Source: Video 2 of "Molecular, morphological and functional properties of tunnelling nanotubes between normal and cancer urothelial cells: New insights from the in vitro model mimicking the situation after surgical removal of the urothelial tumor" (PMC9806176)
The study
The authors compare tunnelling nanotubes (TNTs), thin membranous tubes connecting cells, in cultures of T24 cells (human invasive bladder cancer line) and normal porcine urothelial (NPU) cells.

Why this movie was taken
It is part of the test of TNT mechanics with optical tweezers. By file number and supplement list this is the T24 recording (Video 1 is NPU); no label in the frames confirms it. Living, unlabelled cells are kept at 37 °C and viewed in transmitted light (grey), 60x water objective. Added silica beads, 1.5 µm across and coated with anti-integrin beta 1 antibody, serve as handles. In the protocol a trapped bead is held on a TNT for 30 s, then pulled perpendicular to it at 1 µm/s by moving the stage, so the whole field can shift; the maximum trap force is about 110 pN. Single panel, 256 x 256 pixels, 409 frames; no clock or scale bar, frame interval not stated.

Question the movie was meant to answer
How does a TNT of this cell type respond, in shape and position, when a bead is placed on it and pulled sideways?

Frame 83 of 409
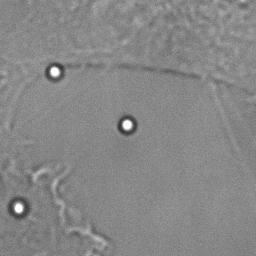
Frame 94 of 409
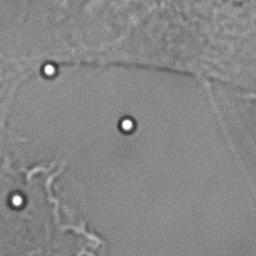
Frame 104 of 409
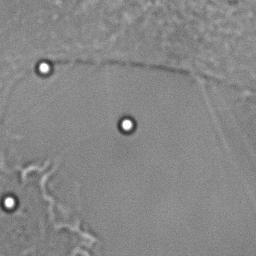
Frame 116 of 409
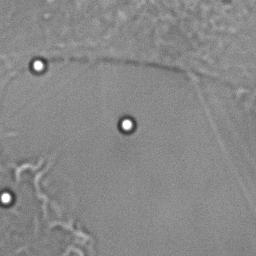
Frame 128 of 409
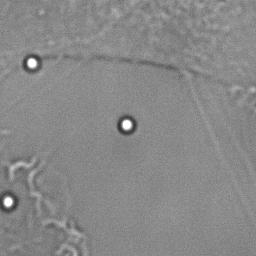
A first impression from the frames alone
A V turns smoothly into a Y whose junction then stays fixed near 120°. Seen: the legs sharpen to about 118-120°, the corner stops moving relative to the cells, and all later stage travel goes into a third arm (4.1 µm, then 7.5 µm) while the angles stay near 120°. Established: fluid tubes under equal tension meet at 120°, and with fixed anchors that junction need not move while the bead is pulled farther. Inference: this nanotube has effectively no bending memory and its junction can move, as in a pure membrane tube, even though T24 nanotubes often contain microtubules and cytokeratin. The transition shows no visible jump or force drop. That fits the corner peeling off the bead as soon as 120° allows it, by drawing a new tether or by zipping the two legs. From the bead's distance, separation may already start near frame 83.

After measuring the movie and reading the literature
Pulled cancer-cell nanotube forks at 120 degrees
In one recording, a bead dragged a thin tube joining two bladder cancer cells into a V until its legs met at about 120 degrees; the corner then stopped and further pulling drew out a third arm at nearly constant force, as a fluid membrane tube under tension would.

This rests on one tube. A bead held by optical tweezers pulls sideways on a tunnelling nanotube between T24 bladder cancer cells. The first reader saw a V become a Y whose corner then stays put near 120°. That is in the pixels.

With frames aligned to the upper cell, the legs close from 159° at frame 44 to 120° at frame 85. Until then the corner rides on the bead, 7-8 px from its centre. At frame 88 (bootstrap 85-90), with the legs at 119°, the corner stops and the gap grows at the stage's own speed. It reaches 44 px in the first hold and 81 in the second. The three angles then stay within 115-126° and the corner within a few pixels. A corner still stuck to the bead would have closed to 53° by frame 300.

The bead's displacement in the trap adds what still frames could not show. Force rises steadily, then almost stops rising at frame 89 (bootstrap 85-90; 83 and 90.5 on separate axes), with no drop. From directions and displacement along one axis, leg tension before the switch and third-arm tension after it agree within about a quarter. A fluid tube at constant tension predicts this: beyond 120° a third arm of equal tension is cheaper than further bending. After release the bead returns to near its start in about ten frames.

Against a perfect match: the tension estimate rises by about a third during the V, creeps up in each pull and relaxes in holds. Viscous membrane flow would do that, but was not tested. The trap is uncalibrated and its axes disagree about twofold. One anchor creeps. Zipped legs are disfavoured because adhesion would give 120° only by coincidence, yet brightness cannot exclude them. Filaments are not visible, so 'no bending memory' means no noticeable rigidity, nothing more.

The normal-cell movie reaches only 130-132° and forms no Y before the bead detaches, so it cannot test the threshold.

The source paper prints this recording as Figure 4B, names the tether and Y-bifurcation and concludes that T24 nanotubes behave as tensed membrane tubes. It gives no angle, stationary corner or force break, and says tether formation did not depend on bending. Equal-tension 120° junctions are established for fluid tubes. This is a tidy measurement of a known kind of event, largely anticipated by the authors.

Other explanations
1. Two legs zipped into a doublet. For: also gives a Y. Against: force balance gives 120° only if adhesion energy equals tension by coincidence; brightness is inconclusive (third arm 2.3-2.9, legs 1.4-2.2). 10%.
2. Coincidental 120°, set by where the tether root or an adhesion point is anchored. For: one tube only; source says tether formation did not depend on bending. Against: angle kept in two pulls, three breaks coincide, arm tensions agree within about 25%. 12%.
3. Trap saturation makes the plateau. Against: break coincides with corner separation; bead stays trapped almost 290 more frames. 3%.
4. Registration, halo or fit artefact. Against: bootstrap SD about 1°, third arm in averaged frames and in the published figure. Below 3%.

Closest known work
Nearest opened: PMC9806176 (source): same V, Y, tether and no-rigidity conclusion. Left as new: the angle at the switch, the stationary corner, the coincident force break.
PMC10339789 (opened): three fluid tubes under equal tension meet at 120° (Steiner minimal trees); same physics, endoplasmic reticulum, no pulling.
PMC5478281 (opened): axon zipper Y-junctions with measured tension; adhesive zipping, mean zipper angle 51°.
PMC3701085 (opened by word search): cell tether forces; TNT branching not found. PMC9551289 and PMC6627088 (opened by word search): no match.
Recalled, not opened, so leads only: Pontes 2008 (glioblastoma TNT bifurcation, cited by the source) and Cuvelier 2005 (V-to-Y coalescence of vesicle tethers). Either may already give the angle.

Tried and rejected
Texture registration alone gave 3-5% less travel than the bead; used, rescaled, only after frame 265. Total force magnitude rejected for tension because its direction is off the arm by about 15°; per-axis estimates used. Brightness as a single-versus-double test: inconclusive. Fits before frame 40 and at frame 252 discarded. A check script failed; a check gain saturated the images.

